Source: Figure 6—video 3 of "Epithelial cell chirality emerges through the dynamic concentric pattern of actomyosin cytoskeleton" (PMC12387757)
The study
The authors culture singly isolated Caco-2 cells, a human epithelial line derived from colorectal adenocarcinoma, on collagen-coated glass. They film the nucleus, cytoplasm and cytoskeleton, and test with inhibitors and a physical model what actin and Myosin II contribute to movements inside the cell.

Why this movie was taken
It is part of the live imaging of actin in cells treated with SMIFH2, a drug used as a formin inhibitor (40 µM in the paper's experiments; it may have other targets). One cell expresses Lifeact-mEmerald, which labels F-actin, shown in grey. Each frame is a maximum intensity projection of a lattice light-sheet stack, so all heights in the cell are flattened into one image. There is no separate nuclear marker. Two pieces of fluorescent debris are marked with a yellow and a red circle, added by the authors. Single panel, 60 frames, about 25 s apart by the printed clock, from 0 to 24.58 min. Scale bar 10 µm.

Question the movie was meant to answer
What do the two marked pieces of debris do over time, and how do they compare with each other and with the surrounding actin?

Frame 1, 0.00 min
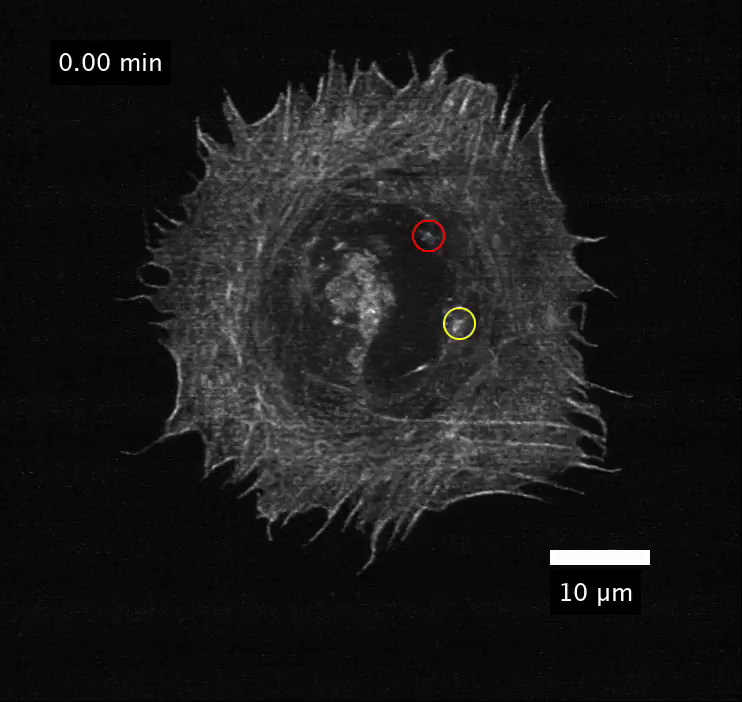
This single Caco-2 cell has no neighbours to bind, so its actin cytoskeleton is organised only by its own contractility and its adhesion to collagen. In spread cells generally, actin polymerises at the edge, formins elongate unbranched filaments, and Myosin II pulls on filaments to bundle them and drive flow. When such forces become organised around the cell centre, they can carry cytoplasm and nucleus along. SMIFH2 should weaken formin-driven assembly, though it also inhibits some myosins, so any effect cannot be assigned to formins alone.

Even in the drug, the cell is well spread, roughly 45 µm across, with a dense actin meshwork in its outer zone. Thin actin spikes, filopodia or retraction fibres, project all round the edge, some continuing inward as radial bundles. Further in, curved bundles run circumferentially around an actin-poor centre. The darkest, kidney-shaped part is probably the nucleus, which Lifeact labels poorly, but it has no marker of its own. Beside it lies a clump of bright actin, whose height the projection hides.

The two debris pieces sit about 9 µm apart along the border of this dark region and can serve as tracers: shared motion would suggest they ride a common flow, different motion that they are coupled to different structures. One frame cannot yet show either.

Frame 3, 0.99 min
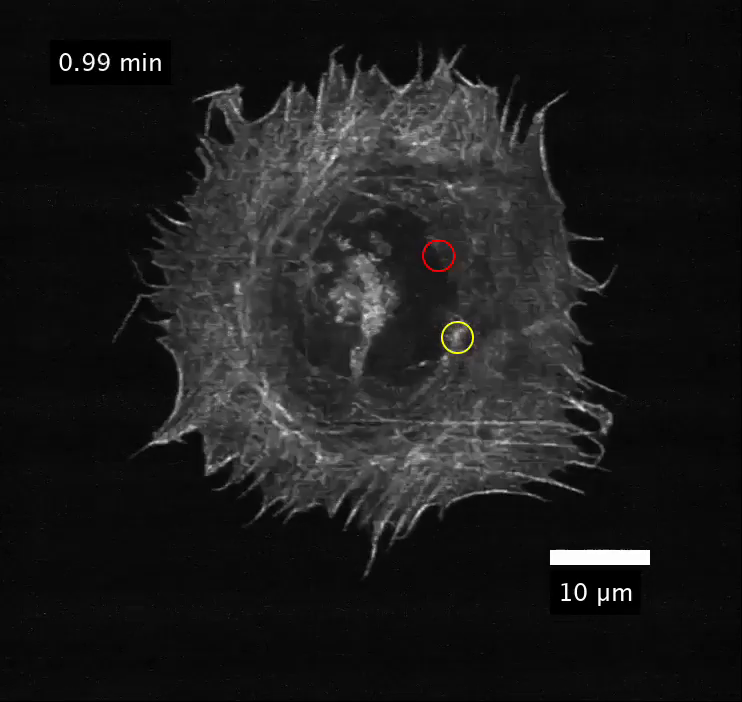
Both debris pieces are being carried the same way around the cell centre, clockwise as viewed here. In about a minute the red-circled piece shifts roughly 2 µm and the yellow-circled piece about 1.4 µm along the border of the actin-poor region, closing their separation from about 9 to 8.4 µm. The cell outline and the long straight bundles near the edge stay largely in place, so stage drift is unlikely. The red piece has become very faint, so its position now depends on the authors' circle.

The central actin clump barely moves, although its tail straightens, so not everything inside the cell is turning together. The debris probably rides cytoplasm or cortical actin sliding past the centre, with the small difference in speed reflecting local coupling or height. If the trend lasts, some organised flow survives SMIFH2; one minute cannot show that. At the periphery, actin spikes bend, lengthen and regroup, so the edge is still remodelling in the drug.

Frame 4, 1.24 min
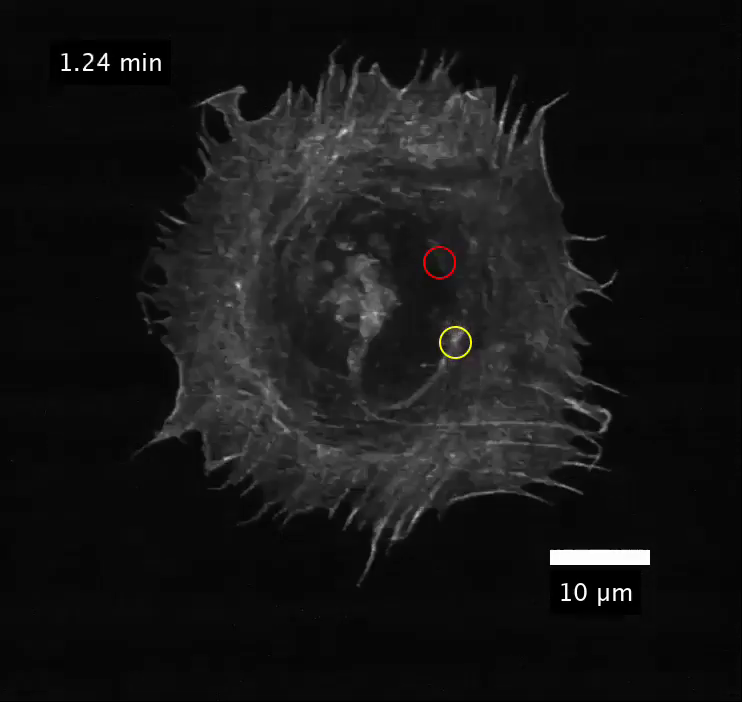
The flow around the cell centre continues in the same direction. Over about 15 s of clock time, the red-circled piece advances roughly 0.7 µm and the yellow-circled piece about 0.55 µm, both clockwise, with their spacing almost unchanged at just over 8 µm. The yellow piece's path is beginning to curve inward with the border of the actin-poor region, which supports rotation around the centre over straight drift. The red piece still cannot be seen clearly inside its circle.

Ahead of the yellow piece, a curved actin bundle now stands out along that border, where only a faint band was visible before. Filaments may be gathering there under contraction, but the bundle may also have been present already, since this frame renders fine texture more smoothly. The central clump again stays in place, so it is probably held at another height or anchored separately. At the edge, one long spike has pulled in or folded back while another lengthens slightly, so local turnover continues in SMIFH2.

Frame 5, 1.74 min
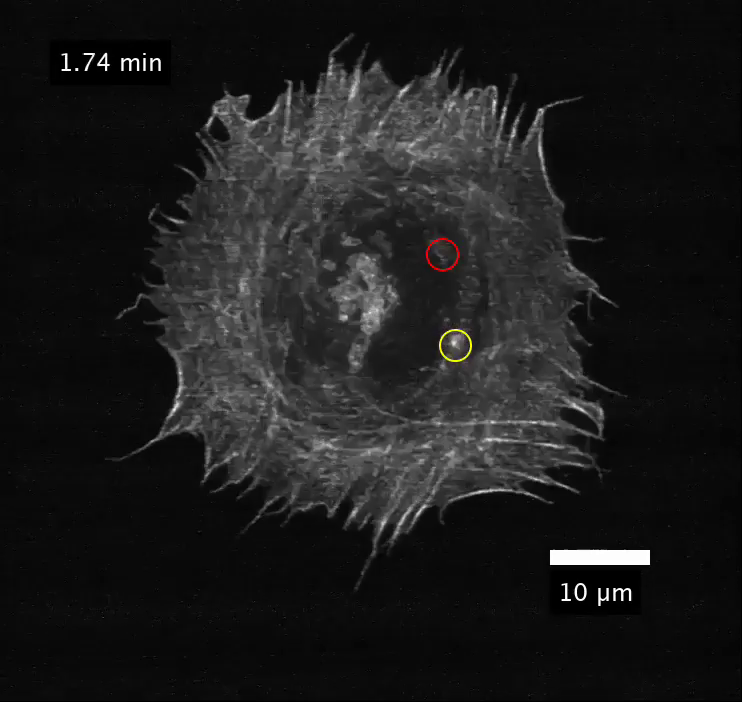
The debris pieces no longer move as a pair, although slow clockwise movement continues elsewhere in the interior. Over about 30 s the yellow-circled piece creeps only about 0.3 µm further clockwise, and fine ring actin on the far side of the cell slides roughly 0.6 µm the same way. The red circle instead shifts about 0.9 µm the opposite way, widening the spacing from about 8.1 to 9.2 µm. A faint fleck is visible inside the red circle again after it looked empty, so this apparent reversal may only correct an uncertain earlier position. If it is real, the red piece is probably coupled to a different part of the cytoplasm or cortex from the rest.

The curved bundle ahead of the yellow piece has faded to a weak, broken band although fine actin looks sharper elsewhere, which weakens the idea of filaments steadily gathering there. The central actin clump still holds its place. At the periphery, a spike lengthens by over 2 µm and a flared corner folds into a small loop, so in SMIFH2 edge actin remodels locally while the outer meshwork does not rotate.

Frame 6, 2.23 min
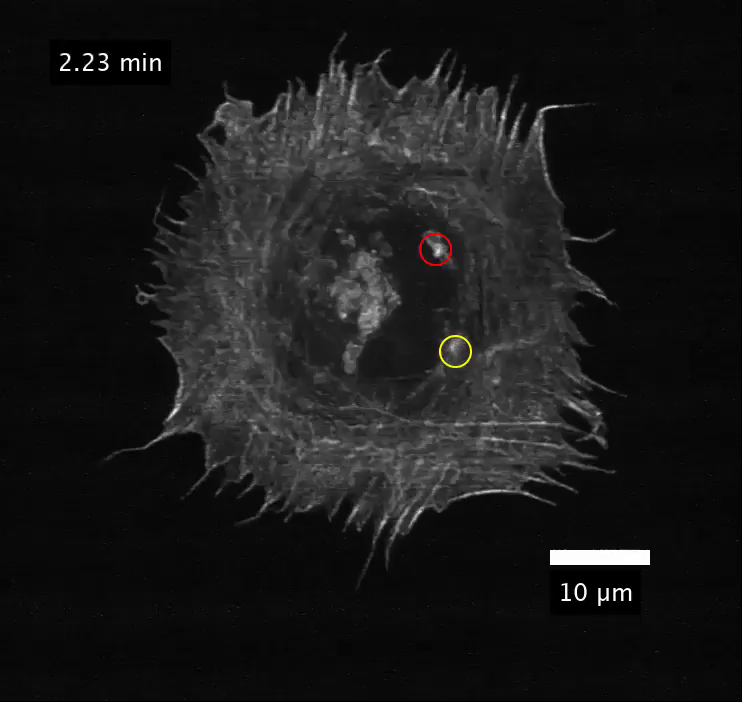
The yellow-circled piece keeps moving clockwise while the red-marked material appears to shift the other way. Over about 30 s the yellow-circled piece moves roughly 0.6 µm further clockwise and the red circle about 0.9 µm anticlockwise, widening their spacing from about 9.2 to 10.4 µm. The red piece is now bright and elongated, about 2.5 µm long. That is longer than its apparent step, so brightening toward its trailing end could displace the mark without any real travel, and the reversal remains uncertain.

Rigid rotation would keep their spacing nearly constant, so if the shift is real the pieces are probably pulled by separate, locally contracting or flowing actin regions. The red piece's brightening may reflect tumbling, compaction or actin gathering on it; Lifeact alone cannot distinguish these.

The central clump stays put. At the periphery, one kinked spike draws back and curls into a small ring as others bend, so remodelling of the edge remains local in SMIFH2.

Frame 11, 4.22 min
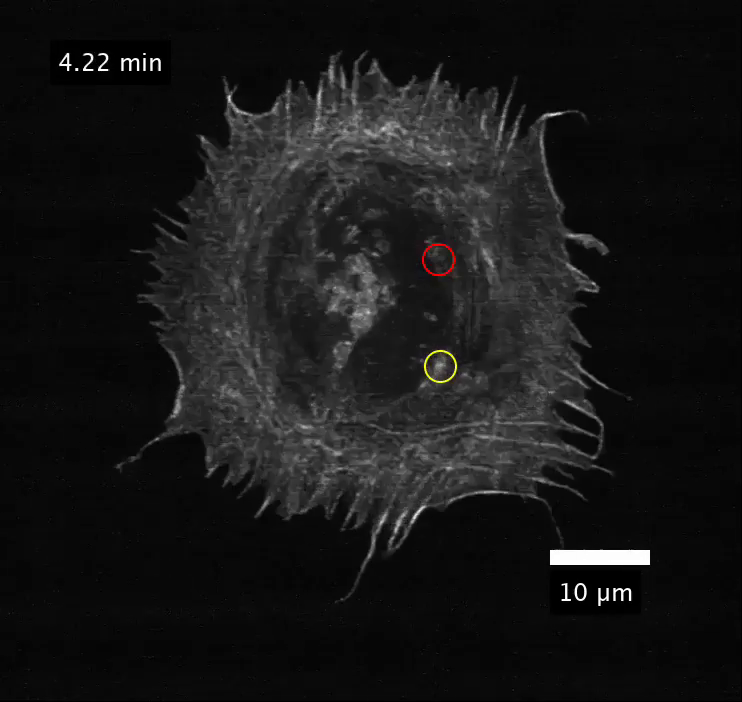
Both debris pieces are moving clockwise again, so the red piece's apparent reversal was brief and the opposed motion in the last note was not a lasting pattern. Over 2 min the yellow-circled piece moves about 2 µm along the border of the actin-poor region, after an initial pause, while the red-circled piece gains about 1 µm. Their spacing stays near 10.5 µm. The red piece dims until it is barely visible, so its track again leans on the circle, and its brightening was temporary.

Meanwhile, circumferential actin bundles sharpen into concentric arcs around the actin-poor centre. Filaments are probably being aligned or compacted by remaining contractility, though a change in bundle height could look similar. A bundle ahead of the yellow piece becomes clear, then fades, and may guide it without proving a pull.

The central clump stays near its place but turns about 5° clockwise as its tail thins and swings, and the ring actin opposite the debris slides by a similar small angle. The interior is therefore probably rotating slowly, with the clump close to the pivot. At the edge, the flared corner opens into a concave arc between two spikes, suggesting local retraction under tension.

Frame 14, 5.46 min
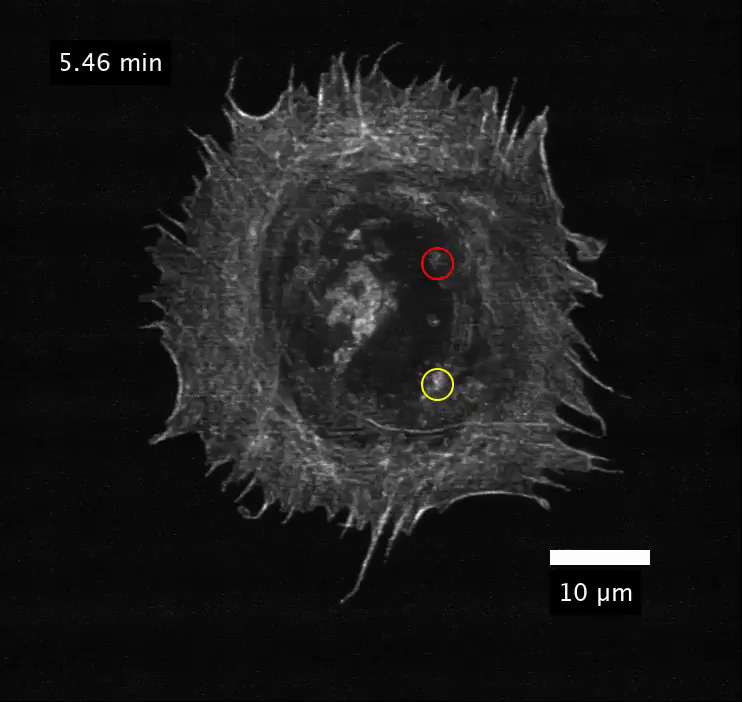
The yellow-circled piece keeps travelling in the clockwise sense, but the interior now looks more as if it is shifting together than turning around a centre. Over about 75 s this piece moves roughly 1.8 µm, with a near-pause partway, while the red-circled piece, still faint, moves only about 0.4 µm the same way. Their spacing therefore widens from about 10.7 to 12 µm.

A small actin speck between them shifts about as little as the red piece. The central clump, on the other side of the dark region, also moves slightly in the same direction, whereas rotation would carry it the opposite way. A slow translation of the interior, with faster local flow around the yellow piece, is probably a better fit, though height changes could contribute.

The curved bundle ahead of the yellow piece persists and bows more strongly, perhaps under local tension. At the edge, two long spikes shorten by about 4 µm, ending in a blunt corner and a small knob, while others lengthen. Protrusion turnover thus continues in SMIFH2.

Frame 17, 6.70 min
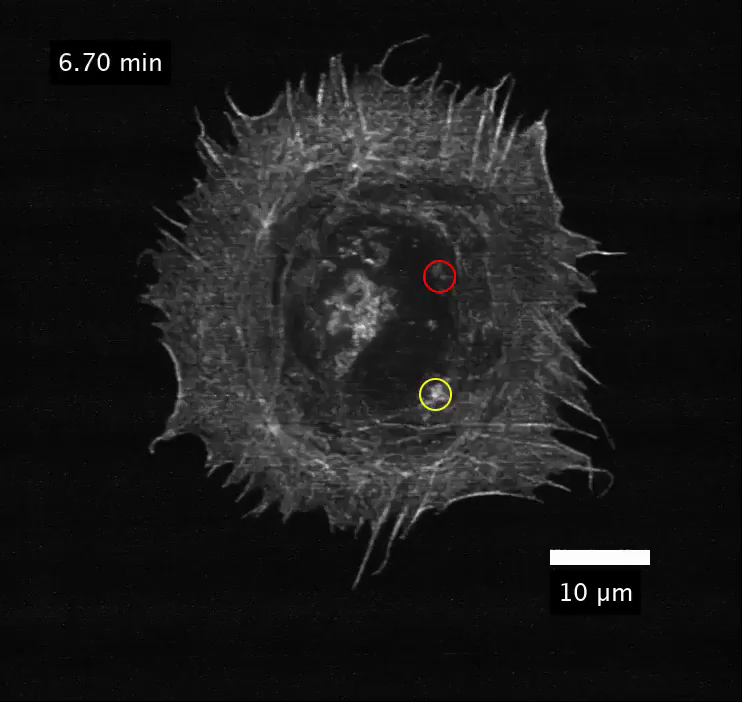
The interior of the cell now shifts more coherently, and still without turning. After pausing for about 30 s, both debris pieces move the same way: the red-circled one by about 1.2 µm, although it is faint, and the yellow-circled one by about 1.0 µm, so their spacing barely changes (about 12 to 11.8 µm). The small speck between them and the central clump across the dark region move only about 0.5 µm, but in the same direction, while the cell corners hold. This supports the slow, uneven translation proposed earlier; heights may differ.

The curved bundle ahead of the yellow piece loses its bow and is replaced by straighter, roughly parallel strands, so that bow was temporary. Bright nodes where fibres converge sharpen on the opposite side of the ring, probably sites of local contraction, though Myosin II is not labelled here.

At the edge, the folded loop gives way to a straight spike and another tip curls into a hook, so protrusions keep remodelling in SMIFH2.

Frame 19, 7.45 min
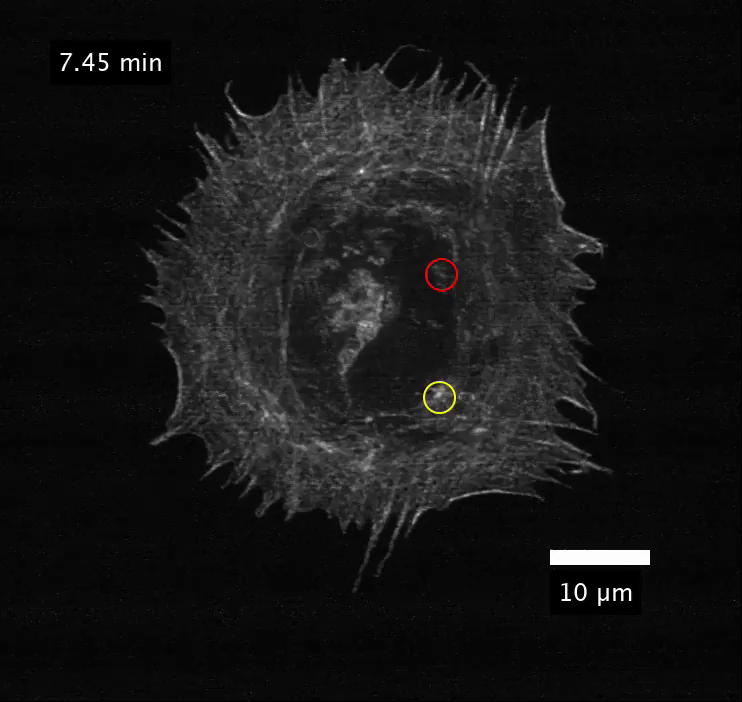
The shared shift of the cell interior largely stalls, so the coherent motion of the last interval was another short episode. The yellow-circled piece moves only about 0.5 µm, mostly outward from the actin-poor centre and mainly in the first 30 s. The faint red-circled piece moves about 0.3 µm, near the limit of what its circle can show, so their spacing edges from about 11.8 to 12.3 µm. Ring actin on the far side of the cell, however, slides about 0.6 µm clockwise, so the flow does not stop everywhere at once.

The bright nodes on that side of the ring disperse into broader bands. If they were contraction sites, as I proposed, they were short-lived. The central clump stays near its place while its tail narrows into a loop with a thin strand, perhaps drawn out under local tension. A small actin ring, roughly 2 µm wide, becomes sharp at the inner border on the side away from the debris; it was already faintly outlined, so it has not newly formed. It may be an actin-coated vesicle or membrane fold.

At the edge, one spike shortens by 2 to 3 µm and a curled tip gives way to a straighter one, so local turnover persists in SMIFH2.

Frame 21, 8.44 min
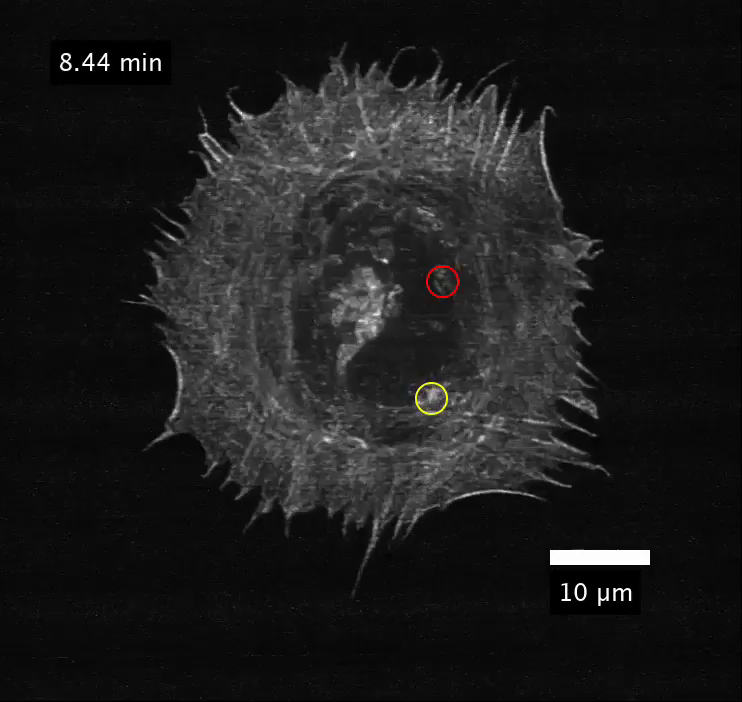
Both debris pieces move clockwise again after the near-stall, mostly in the second half of the minute: the red-circled piece by about 0.75 µm and the yellow-circled piece by about 0.8 µm. Their paths are nearly perpendicular, each following its stretch of the actin-poor border. Across the cell, ring actin slides about 6° (roughly 0.9 µm) clockwise, the small actin ring is carried about 1 µm the same way, and the central clump turns about 4° almost in place. Movement in opposite directions on opposite sides of the cell fits circulation, not the shared translation I favoured for the previous minutes, with the clump near its pivot. The small speck between the debris pieces barely shifts, so the flow is not rigid.

On the side opposite the debris, actin bands now lie in closely spaced concentric arcs and the inner border sits slightly further inward, perhaps through residual contraction or a change in height. The thin strand below the clump has disappeared from view, so it was short-lived or left the plane where it is visible.

At the edge, one of two neighbouring long spikes largely retracts while others lengthen by 1 to 2 µm, so protrusion turnover continues in SMIFH2.

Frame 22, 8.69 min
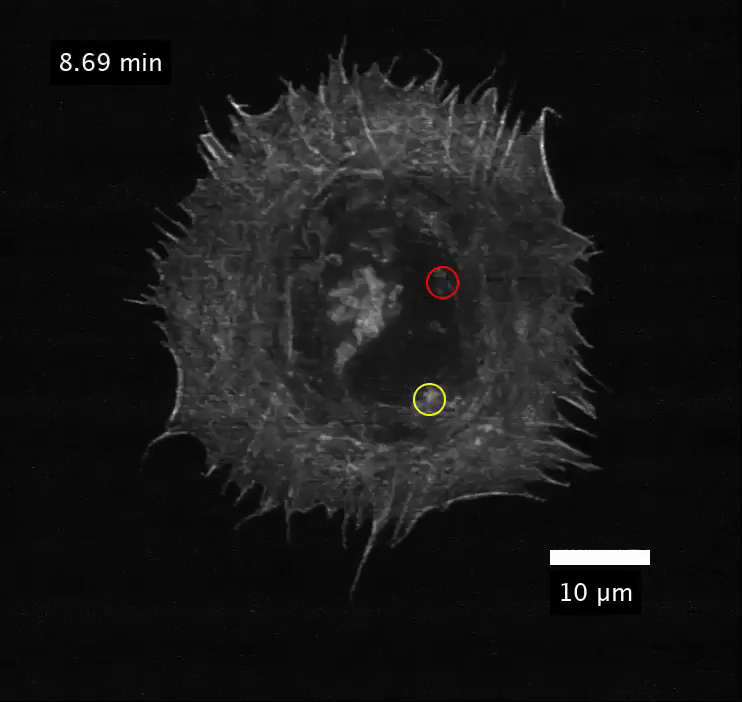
The circumferential flow along the actin-poor border almost stops again, so the latest clockwise step was another short burst. Over 15 s the yellow-circled piece moves only about 0.2 µm further clockwise and the faint red-circled piece about 0.1 µm, too little to distinguish from marking error. Their spacing stays near 11.7 µm, and the speck between them and the central clump also hold still. Movement in SMIFH2 therefore remains intermittent, perhaps because the remaining forces are poorly sustained.

Of the concentric arcs opposite the debris, mainly one straight bundle along the inner border stays distinct. This frame is dimmer and smoother, so the others need not have disassembled. A radial bundle now reads as a continuous line from near the edge to the circumferential bundles, possibly linking the two.

At the edge, a straight spike bends into an arc, a looped one shortens or unfolds, and another lengthens by about 1.5 µm, so protrusions remodel while the interior pauses.

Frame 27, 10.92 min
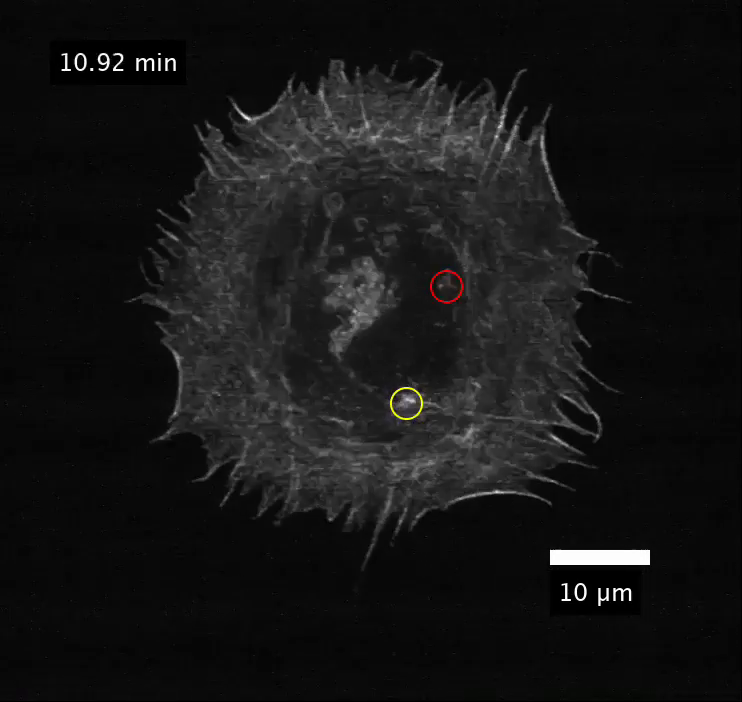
Clockwise circulation resumes and now shows on both sides of the cell, though its speed is very uneven. Over about 2.2 min the yellow-circled piece travels about 2.4 µm along the actin-poor border in two bursts separated by a near-pause. The faint red-circled piece drifts clockwise, partly slips back, and nets only about 0.5 µm, so their spacing grows from about 11.8 to 12.4 µm.

On the opposite side, the small actin ring first noted at the inner border, now clearly carrying a stalk, is carried about 2.3 µm clockwise, as far as the yellow piece. The central clump creeps about 1 µm and turns roughly 6 to 8° clockwise, its tail drawing up further. These opposed directions across the centre are strong evidence for circulation over translation. The red piece and the speck between the debris lag behind, so the flow is not rigid and probably differs between layers.

Other small actin rings appear above the clump, possibly membrane folds or vesicles. At the edge, the longest spike shortens by about 3 µm late in the interval, while neighbouring tips curl together elsewhere, so protrusion turnover persists in SMIFH2.

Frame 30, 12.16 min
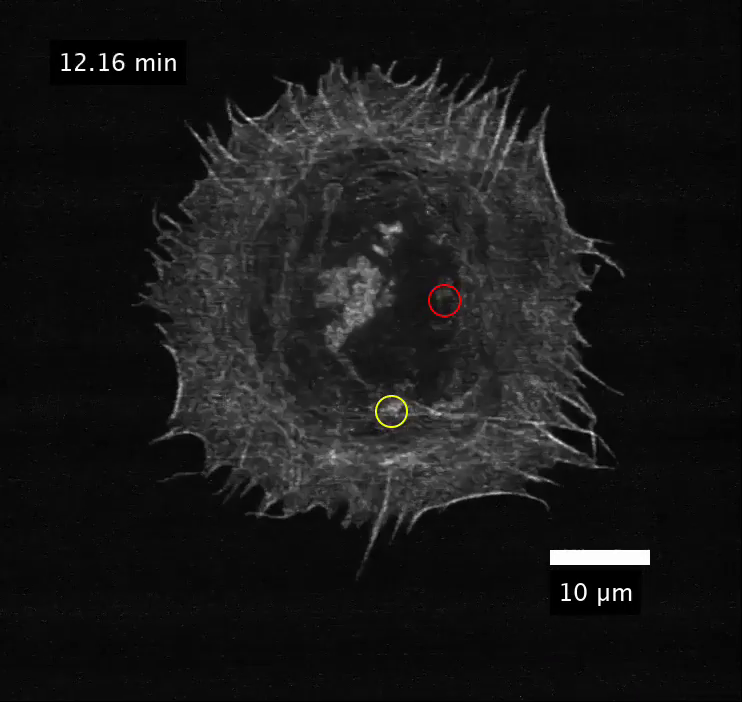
Both debris pieces move clockwise together, the clearest coordinated step since the start of the movie. Over 75 s the yellow-circled piece travels about 1.7 µm and the red-circled piece about 1.4 µm. They speed up together, each covering about 1 µm in the last 30 s. Their paths lie almost at right angles along different stretches of the actin-poor border, and their spacing stays near 12.3 µm, so shared circumferential flow fits better than translation. The red piece remains faint, and the speck ahead of it barely moves, so the flow is still not rigid.

A thin actin strand again links the central clump's tail to the region ahead of the yellow piece, while a long bundle trails behind it toward the edge. These could guide or tether the piece, but nothing shows that they pull it. The clump shifts only about 0.5 µm, mainly outward. Above it, most small actin rings give way to two compact bright patches, perhaps by local actin gathering. Spikes still bend and regroup.

